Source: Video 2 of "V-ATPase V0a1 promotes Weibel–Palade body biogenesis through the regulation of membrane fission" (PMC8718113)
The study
The authors use cultured primary human umbilical vein endothelial cells (HUVECs) to ask how Weibel–Palade bodies (WPBs), the elongated secretory granules that store von Willebrand factor, are made at the trans-Golgi network, and whether two isoforms of a subunit of the V-ATPase proton pump (V0a1 and V0a2) have a role. They deplete each isoform with shRNA.

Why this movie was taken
It is the control for live imaging of WPBs in V0a1-depleted cells (Video 3). The cells here received a non-targeting control shRNA. Genes were delivered by lentivirus. Green is P-selectin-EGFP, a protein packaged into WPBs, marking WPBs; red is mKate2-Giantin, marking the Golgi apparatus. Single panel. The printed clock runs from 0 to 24:08.887, read as minutes and seconds (about 24 min); about 102 distinct frames, so roughly 14 s apart if evenly spaced. Scale bar 5 µm.

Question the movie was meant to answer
In control cells, where are the WPBs relative to the Golgi apparatus, and how much, if at all, do they move over time?

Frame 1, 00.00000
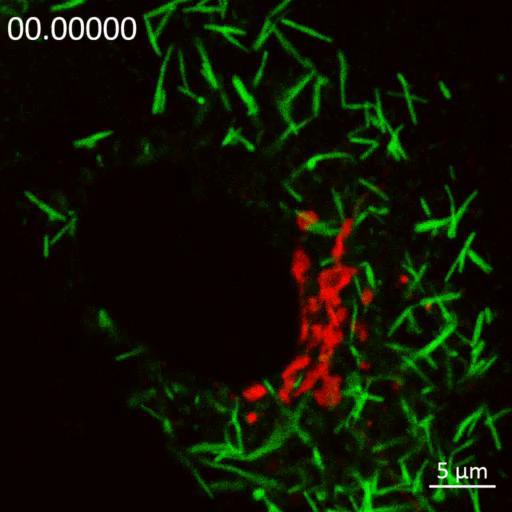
This endothelial cell stores von Willebrand factor (VWF) in mature-looking Weibel–Palade bodies spread well beyond the Golgi, the arrangement expected if finished granules leave their birthplace. From other work, VWF multimers pack into tubules as granules form at the trans-Golgi network, and these tubules give the granule its rod shape. The V-ATPase acidifies the lumen, which supports this packing; granules then detach, mature and move along microtubules, and many are held near the periphery by actin-linked tethers until a stimulus triggers exocytosis (PMC12222149). This cell received non-targeting shRNA, so both V0a isoforms should be intact, and it sets the baseline for granule position and motion.

Giantin outlines a ribbon of Golgi pressed along one side of the unlabelled nucleus, with a few separate fragments nearby. P-selectin-EGFP fills straight rods, mostly about 1–3 µm long with a few near 4 µm, suggesting that packing works normally here. Most P-selectin signal lies several micrometres from the Golgi (median about 6.5 µm), some beyond the far side of the nucleus; only about 15% is within 2 µm. A few rods lie against the ribbon or between its elements; these may be newly forming or just passing, and one frame cannot tell. Nor can it show whether crossed rods are attached or merely overlap, or how far any granule travels.

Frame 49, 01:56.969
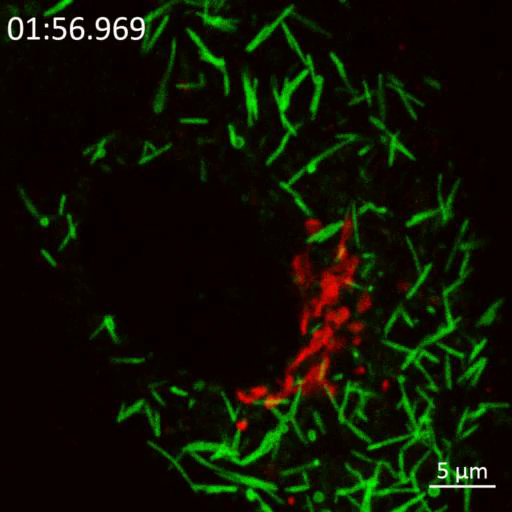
The granules mostly jiggle and pivot in place, so this resting cell keeps them dispersed without large-scale transport. Many recognisable rods outside the Golgi, including the branched group on its cytoplasmic side, stay within about 1–2 µm of their starting positions over two minutes. Within that group, one WPB swings from nearly parallel to the cell's long rod to a steep angle over roughly the first minute, as if held near one end while the other sweeps. Tethering, microtubule motors that briefly engage, or crowding could each produce this; the movie has no cytoskeletal label to separate them. Some crossed rods separate into end-to-end pairs, which favours overlap over fusion for those.

The Golgi ribbon also remodels, its lower fragment joining the ribbon's end along the nucleus. P-selectin signal now overlaps Giantin in a few spots there, but cargo, a forming granule or a passing one would look alike. Rods newly sharp around the nucleus probably include some brought into focus by a focal shift, so they are not evidence of new granules.

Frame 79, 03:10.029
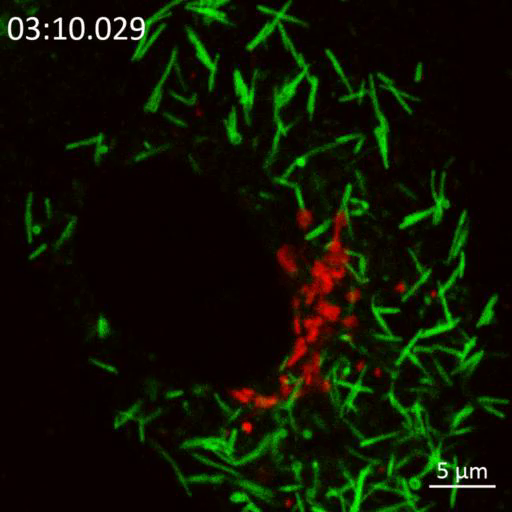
The WPBs still explore small territories rather than travelling, and some neighbours now seem to move as linked units. On the cytoplasmic side of the Golgi, two rods meeting at a tip swing round together by roughly half a right angle, mostly within about 15–30 s, while keeping their shared vertex, which shifts 1–2 µm toward the Golgi. Staying joined through that turn favours a physical link or shared cytoskeletal track over chance overlap, though fusion is unproven. By contrast, a crossed cluster farther out realigns nearly end to end, so contacts there are more flexible. One rod beside the far side of the nucleus probably slides about 2 µm, a rare larger step that could be a brief motor run.

Giantin-positive elements loosen, and one beside the nucleus becomes more clearly separate from the ribbon. P-selectin signal persists at the ribbon's lower end for over a minute, making a quick passer-by less likely there, whereas overlap farther along fades. No granule is seen budding or leaving.

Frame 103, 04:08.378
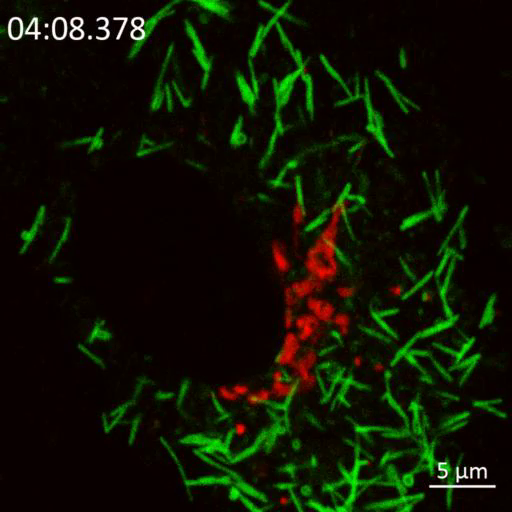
The Golgi and perinuclear region move slightly as a body while the WPBs on the Golgi's cytoplasmic side largely hold position, so some apparent granule displacement is probably shared nuclear or cytoplasmic drift. Giantin elements along the nuclear edge shift about 0.6–0.7 µm toward the nucleus, gradually; the linked V-shaped pair and the long rod beyond the Golgi barely move. Different anchorage of these regions is a reasonable guess.

The nucleus's far side shows larger steps. Between 03:10 and 03:24 one short WPB appears about 2.8 µm along the nuclear edge from its previous place, if it is the same granule, roughly 0.2 µm/s. A longer rod lower down shifts about 2 µm at 03:54 and is back by 04:08. Brief, reversible motor runs would explain both.

Elsewhere WPBs still pivot in brief steps. A rod touching the base of the V holds its angle for about 45 s, then swings within about 15 s to lie nearly parallel to one arm, while the V itself stays joined. This supports a stable link within the pair and a looser contact with the third rod.

The ribbon opens into more distinct elements, one now a Giantin ring, consistent with cisternae reorganising or tilting through the focal plane. P-selectin still marks its lower end, but no granule visibly leaves.

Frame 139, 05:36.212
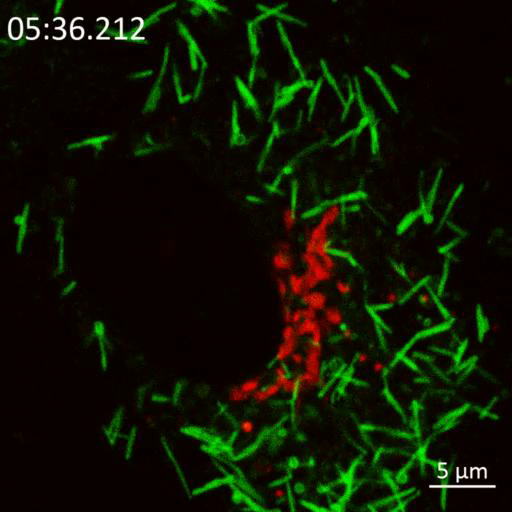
The Golgi reconnects while its nearest Weibel–Palade bodies stay close and turn rather than leave. The Giantin ring narrows and closes over roughly the first minute, and separate elements lower down merge into longer strands, so the earlier opening looks like reversible ribbon remodelling, though cisternal tilt could contribute.

One WPB on the ribbon's cytoplasmic edge keeps its tip on Giantin throughout while its free part swings outward, which suggests a contact or shared track rather than chance overlap. Nearby, a P-selectin spot stays beside a small Giantin element for over a minute; it could be a cargo carrier, a forming granule or a rod seen end-on.

At the ribbon's tip, rods that met at angles line up end to end. Farther out, a rod pivots about 1 µm around its contact with the long rod's end, which barely moves: hinge-like motion, probably from a local tether or contact, without net export.

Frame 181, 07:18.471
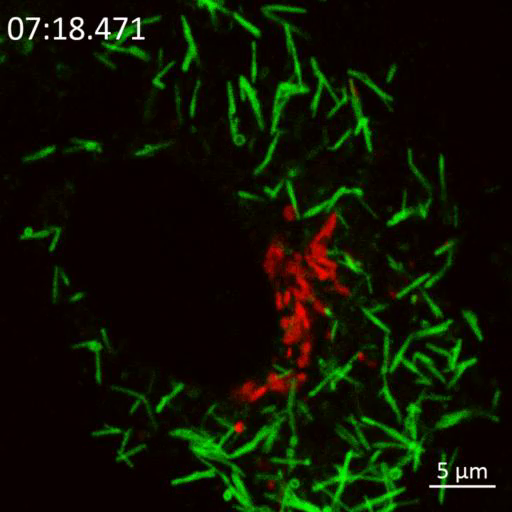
The Golgi rearranges faster than its neighbouring Weibel–Palade bodies travel. Round Giantin elements on its cytoplasmic side give way within about a minute to slanting strands running back to the ribbon, consistent with cisternae fusing or tubules bridging them, though tilt could contribute. One strand ends at the persistent P-selectin spot, and a short rod about 1.5 µm long appears beside it from about 07:03. That could be a forming granule or a WPB tilting into focus.

The most persistent Golgi contact is at the ribbon's lower end, where a slender P-selectin rod keeps one tip on Giantin membrane throughout, while the rest points into the cytoplasm. A faint Giantin trace lies beside it around 05:36 and 06:05. It may be a granule still joined to its parent cisterna, or a finished one held there; budding is not shown. Farther out, a thin, faint Giantin streak lies along a WPB several micrometres from the ribbon, possibly a mobile Golgi-derived tubule.

The WPBs still pivot locally. On the far side of the nucleus, one swings through a large angle between about 06:34 and 06:49, ending tip to tip with a neighbour. The V-shaped pair opens and lines up with a rod below. The "long rod" of earlier notes now kinks sharply and looks like two granules end to end, probably not one. Even so, the dispersed pattern holds.

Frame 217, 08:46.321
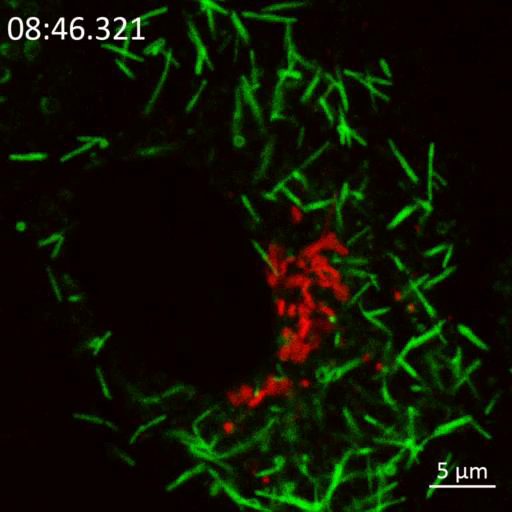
The Golgi ribbon disconnects from its lower fragment, while most surrounding Weibel–Palade bodies keep their territories. From about 07:33–07:47 the lower Giantin strand draws apart from that fragment, leaving a gap of roughly 1–2 µm with a small round element in it. This is probably a thinned or broken bridge, as expected of a ribbon that continually links and unlinks. The slender P-selectin rod that touched this end of the Golgi stays with the lower fragment, its tip still on Giantin at 07:47 and 08:17 before it blurs, so its contact outlasts the break.

The P-selectin spot at the tip of a Giantin strand persists, and the short rod beside it stays in view without obviously lengthening or leaving. That weakens a passing carrier as the explanation but does not show granule formation. Another WPB comes to lie across the ribbon's nuclear edge by 07:33 and remains there, so mature-looking rods can also settle beside the Golgi.

Beyond the far side of the nucleus, a round P-selectin structure and its adjoining rod come apart at about 08:46, favouring contact between separate organelles. A P-selectin ring beside the Golgi outlines a membrane, possibly an endosome or a rounded granule. The star-like WPB cluster stays anchored as its rods reorient.

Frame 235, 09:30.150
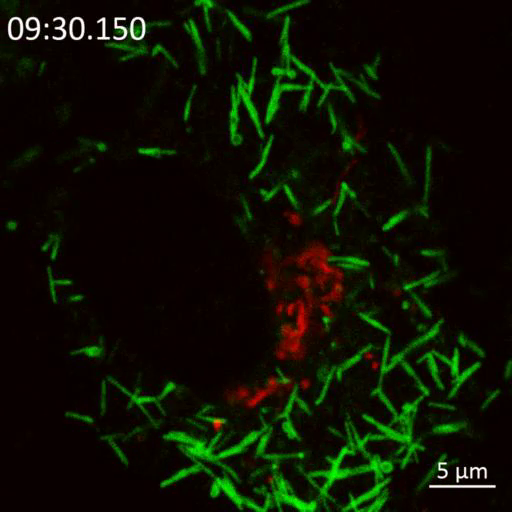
The Golgi sends out a thin membrane tubule, and this is the clearest long-range movement here so far. From a faint stub at the ribbon's upper end, a Giantin streak reaches several micrometres into the cytoplasm by about 09:15. By 09:30 its far part lies roughly 3 µm farther out, and a gap separates its visible base from the ribbon. That pace, around 0.2 µm/s, suggests kinesin-driven extension along a microtubule, possibly with detachment, although the base may simply have left focus.

The Weibel–Palade bodies nearby do not follow it; they pivot and keep their territories, so Golgi membrane can move outward without carrying the granules along. The many rods newly sharp below the nucleus, as the ribbon dims, probably reflect a focal shift rather than new granules.

The rod across the ribbon's nuclear edge is lost by 09:15, so my earlier suggestion that it had settled there is weaker. The P-selectin spot now sits slightly off its Giantin strand, but the focal change prevents calling this budding.

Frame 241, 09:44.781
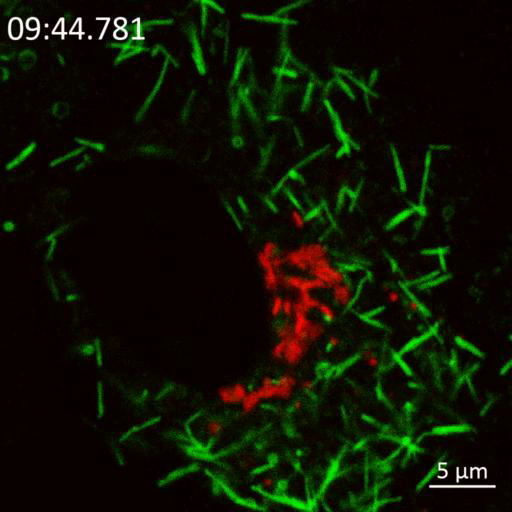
The Golgi and many Weibel–Palade bodies occupy different depths in this cell, and that layering, more than transport, explains most of this 15 s change. The Giantin ribbon sharpens into branched strands while many rods below the nucleus blur or fade together, as a focal shift would produce; coordinated loss by exocytosis would be a poor explanation.

With the Golgi sharper, the ribbon's lower end and the lower fragment remain about 1 µm apart, supporting a real break in this plane. The P-selectin spot again meets the tip of a curved Giantin strand, so its earlier offset need not mean release. The outward Giantin tubule is gone, but retraction, departure and defocus are indistinguishable; my kinesin-driven speed estimate was too confident given the changing focus.

The star-like WPB cluster keeps its hub, supporting local anchorage. P-selectin rings about 1 µm wide away from the Golgi sharpen from dim discs already present at 09:30; they could be endosomes or rounded granules.

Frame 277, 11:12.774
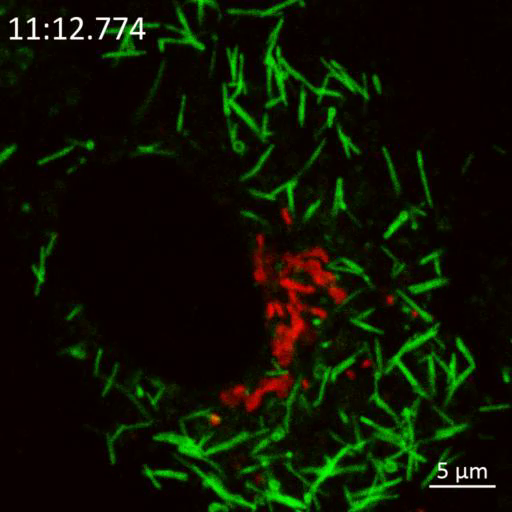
The Weibel–Palade bodies regroup by folding at their contact points, gaining little net distance from the Golgi. Above the ribbon, an apparently straight, long rod bends by 10:28, and by 10:58 it has become three granules meeting at a hub that moves less than its arms. A nearby zigzag folds into an A shape between about 09:59 and 10:14. Other contacts give way: a forked cluster parts from its long rod by 10:43, and another rod swings its lower tip off a thick neighbour. Contacts therefore range from lasting to reversible, probably local tethers or shared tracks.

The ribbon's gap from its lower fragment persists, supporting a lasting break. The P-selectin spot ends just off its Giantin strand, although Golgi drift complicates any claim of release. A small Giantin element near the lower fragment sits at the tip of an arched P-selectin rod and overlaps its signal from about 10:43, through contact, cargo or superposition. A faint Giantin streak above the ribbon lasts only until 10:43, possibly a short-lived tubule.

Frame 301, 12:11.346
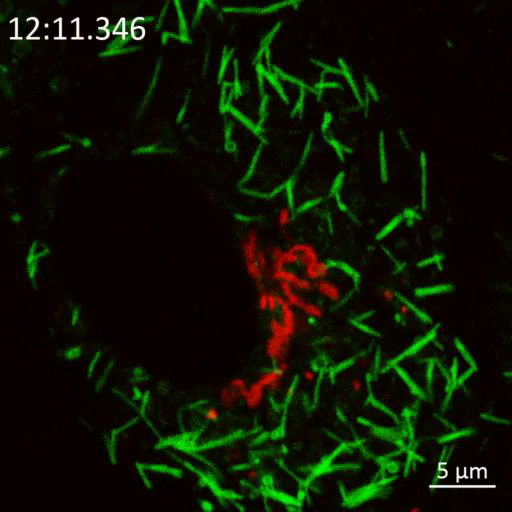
The nucleus, Golgi and granules closest to them drift together by roughly 0.5–1 µm toward the cell side opposite the Golgi, while the Weibel–Palade bodies farther out on the Golgi side, including the star-like hub, barely move. This again suggests that the two regions are anchored differently, and it means that some WPB–Golgi distance changes are not transport. The persistent P-selectin spot drifts with its Giantin strand, so its slight separation still does not show release. The small element near the lower fragment keeps both markers throughout, making chance superposition less likely there.

WPBs above the ribbon pivot until their tips meet, forming a continuous chain by 12:11 without clear net travel. A granule touching the ribbon's cytoplasmic side bends into a hook, probably two rods meeting end to end. A Giantin punctum meets another rod's tip at 11:27 but parts by 11:42, suggesting a fleeting contact.

The ribbon spreads into a loop and slender strands, and its lower gap narrows, so I was too quick to call that break lasting.

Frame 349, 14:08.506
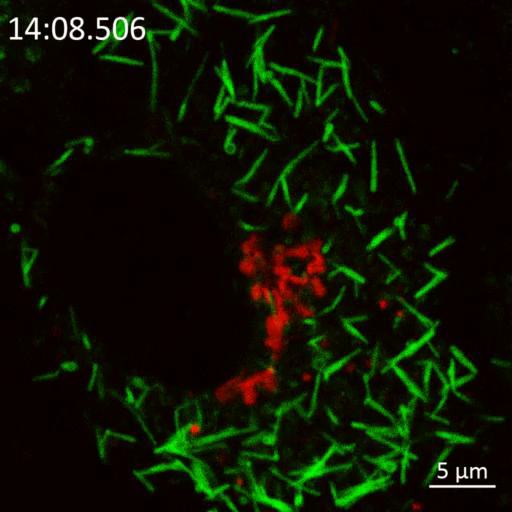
The Weibel–Palade bodies keep exchanging contacts with their neighbours without leaving their territories. Beyond the Golgi on its cytoplasmic side, one granule first forms the stem of a T. By 12:40 it reaches a neighbouring rod below, and by 13:10 it has left its first partner and formed a V with that neighbour. Such swapping favours reversible contacts, perhaps along shared tracks, over fusion. The hook beside the ribbon separates into two rods by about 12:40, supporting the end-to-end reading, and the chain above the ribbon breaks into separate groups. The star-like hub barely moves.

The gap between the ribbon and its lower fragment persists, with P-selectin still between them. The Golgi's slender strands become thicker and rounder, through cisternal rearrangement or defocus.

The small Giantin element near the lower fragment moves about 1.7 µm in steps of 0.6 µm or less. About 0.6 µm of that is shared with the granules around it, so local drift and tugging by the rods it touches explain it as well as motor runs do. Its P-selectin overlap fluctuates, weakening by 12:55, returning around 13:24–13:39 and weak again by 14:08, so repeated contact with neighbouring rods is likelier than carried cargo.

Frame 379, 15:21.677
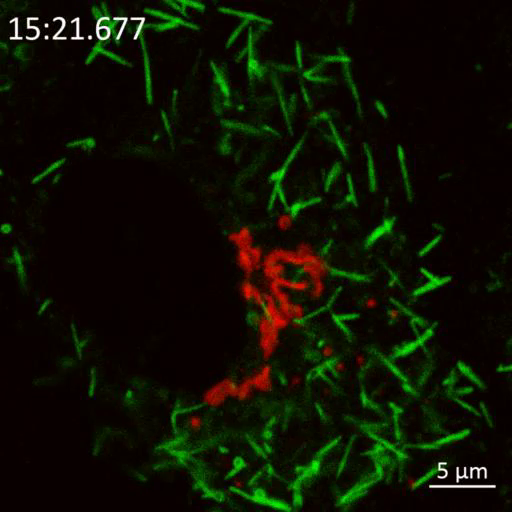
The Golgi reshapes in place relative to its surroundings while the Weibel–Palade bodies beside it keep touching it and pivoting, so contact with Giantin membrane does not lead to visible departure. By about 14:37 the rounded elements resolve into linked strands, and by 15:21 a broad loop with an inner strand has formed. Cisternal fusion or tubule bridging may contribute, but many rods below the nucleus dim as the Golgi sharpens, so a focal shift explains part of this.

A bent WPB at the loop's outer edge straightens with its inner end still at the Golgi. Lower down, another rod meets a strand's tip at about 14:37 and stays there, forming a fork with its neighbour, which suggests a semi-stable contact or shared track. From about 14:22 a P-selectin rod also lies along a Giantin strand near the nuclear edge.

The ribbon's lower gap narrows without clearly closing. The P-selectin spot there is lost from about 14:37; departure and defocus cannot be separated. Several Giantin puncta stay clustered on the cytoplasmic side. The Golgi, most WPBs on its cytoplasmic side and those beyond the nucleus all drift the same way by about 0.4–0.5 µm, so this motion is common to the cell or the stage and carries no granule away from the Golgi.

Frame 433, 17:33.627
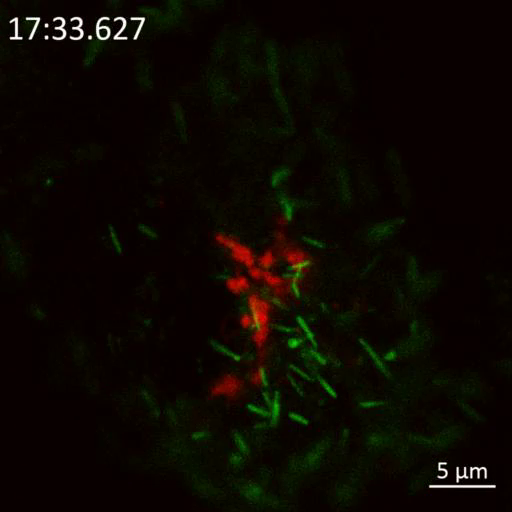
This cell holds Weibel–Palade bodies at several depths around its Golgi, and the abrupt change between 17:19 and 17:33 exposes another layer rather than a loss of granules. Peripheral rods blur together as the Giantin ribbon breaks into blocks, while short, sharp rods appear beside the Golgi and a few cross the former nuclear shadow. Mass exocytosis would not explain all three, so the plane has moved, probably to above the nucleus, where a flat cell is thickest. Granules near the Golgi here need not be newly made.

Before that, the WPBs keep their territories. The fork at the Golgi strand's tip survives to 17:19, supporting a semi-stable contact. Giantin strands narrow the lower gap until ribbon and fragment meet or nearly meet around 16:49, consistent with relinking. A P-selectin rod lies along a Giantin strand throughout this period, drifting with it: possibly a forming granule, or a finished one held there. A P-selectin ring about 1 µm wide comes into sharper view just beside it on the nuclear side, perhaps an endosome or a rounded granule. No budding is visible.

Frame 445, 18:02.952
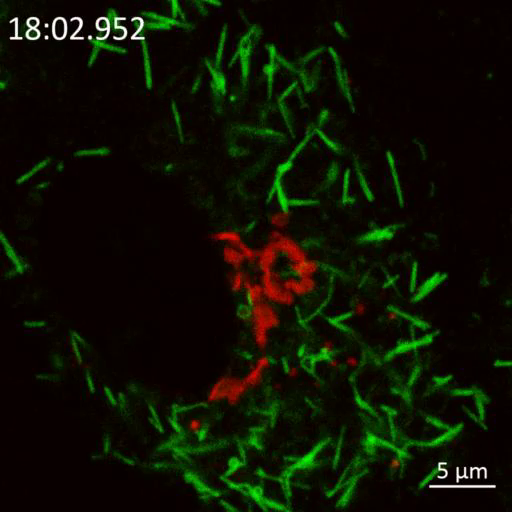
Weibel–Palade bodies reappear throughout the periphery within about 15–30 s, far too fast for new granules to form and travel there. This confirms that the cell's granules were retained and that the plane had moved. The nuclear shadow returns too, and a rod beyond one end of the nucleus lies where its blurred image did at 17:33, so the dispersed store survives largely in place.

The Golgi resolves into a Giantin loop about 4 µm across, with P-selectin inside. The ribbon nearly meets its lower fragment at 17:48, but a gap of about 1 µm separates them at 18:02; renewed unlinking or changing depth could explain this. Giantin puncta become clearer among the cytoplasmic rods, possibly carriers or small Golgi elements.

A roughly 1 µm P-selectin ring persists against the ribbon's nuclear edge, probably an endosome or a rounded granule. Beyond the loop, a thin, curved P-selectin thread about 4 µm long stands out at 18:02. Its curved part lies where the arm of the Golgi-side fork was before the focal change, and its far end meets the dim rod at the loop's edge. Slender WPBs joined end to end are therefore the likelier reading, with a membrane tubule less so, and it does not establish export from the Golgi.

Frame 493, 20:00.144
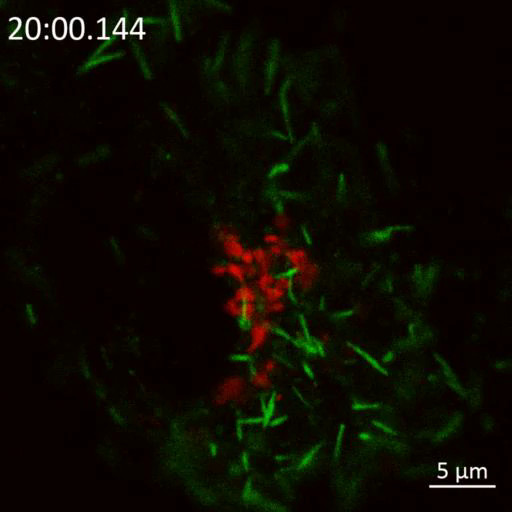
The Weibel–Palade bodies again keep their territories, and most of the late change is a new optical plane, not biology. Between 19:30 and 20:00 peripheral rods blur and the Giantin loop resolves into blocks, while rods beside the Golgi stay sharp, much as at 17:33. A milder shift by 19:01 probably brings several rods near the lower Golgi fragment into view. An oblique WPB on the cytoplasmic side barely moves from 19:01 to 20:00, so neighbours that dim need not have left.

Two WPB-like rods stay with the Golgi. One sits within the Giantin loop, clearly from 19:01; another lies along the ribbon's nuclear side with its lower end touching the P-selectin ring throughout. That persistence favours a real association, perhaps a forming granule with an adjoining endosome, or a finished granule held there. Neither visibly leaves.

The curved P-selectin thread lasts until 18:46 and is gone by 19:01, as the plane shifts, so defocus is as likely as separation of its parts. The lower fragment thins into two pieces by 19:01, another possible unlinking.

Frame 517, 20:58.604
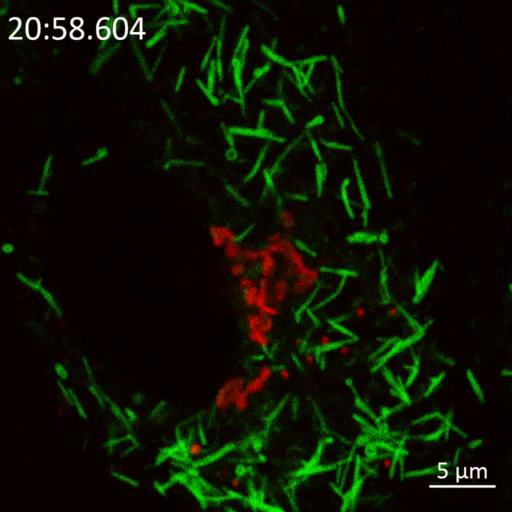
The dispersed store of Weibel–Palade bodies returns as the optical plane moves back down, again showing that this resting cell had retained its granules. Dense peripheral rods reappear mainly between 20:14 and 20:29, then sharpen further by 20:58, too fast for synthesis and transport.

The Golgi's blocks resolve into a ribbon and open loop. The rod within that loop is lost by 20:29. On the nuclear side, the P-selectin ring also goes by 20:29, while its adjoining rod fades only by 20:58, so ring and rod probably lie at different depths; departure cannot be excluded. The lower Giantin fragment looks continuous again, which weakens my suggestion that it unlinked.

Among the cytoplasmic WPBs, three Giantin puncta stay within about 0.3 µm from 20:14 to 20:58. They are probably held Golgi elements rather than carriers in transit. Beside them, WPBs still pivot: by 20:58 two meet in a sharp V, with no clear travel away from the Golgi.

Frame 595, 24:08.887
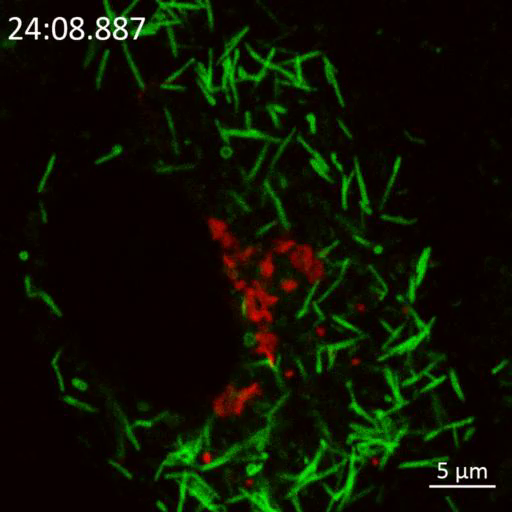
The Weibel–Palade bodies end the movie as they began, dispersed beyond the Golgi and moving mainly within small territories. The V among the cytoplasmic rods keeps its form until at least 23:39 before its apex loosens, and the star-like hub stays put as its rods reorient. Over about 24 minutes, this resting control cell shows local exploration without wholesale movement toward or away from the Golgi.

A P-selectin rod lies along the ribbon's nuclear edge from 21:27, and a ring reappears there by 22:55. Their earlier loss is therefore best explained by defocus, and they may be held beside the Golgi. Another P-selectin rod overlaps the lower Giantin fragment from about 22:26, clearest through 23:39, perhaps a forming granule or one at another depth; budding is not seen. WPBs briefly chain from the ribbon's lower tip by 23:39, then loosen.

The Giantin ribbon separates into more distinct elements, through remodelling or a modest focal change. Several puncta beside it shift only about 1 µm or less, supporting local retention.

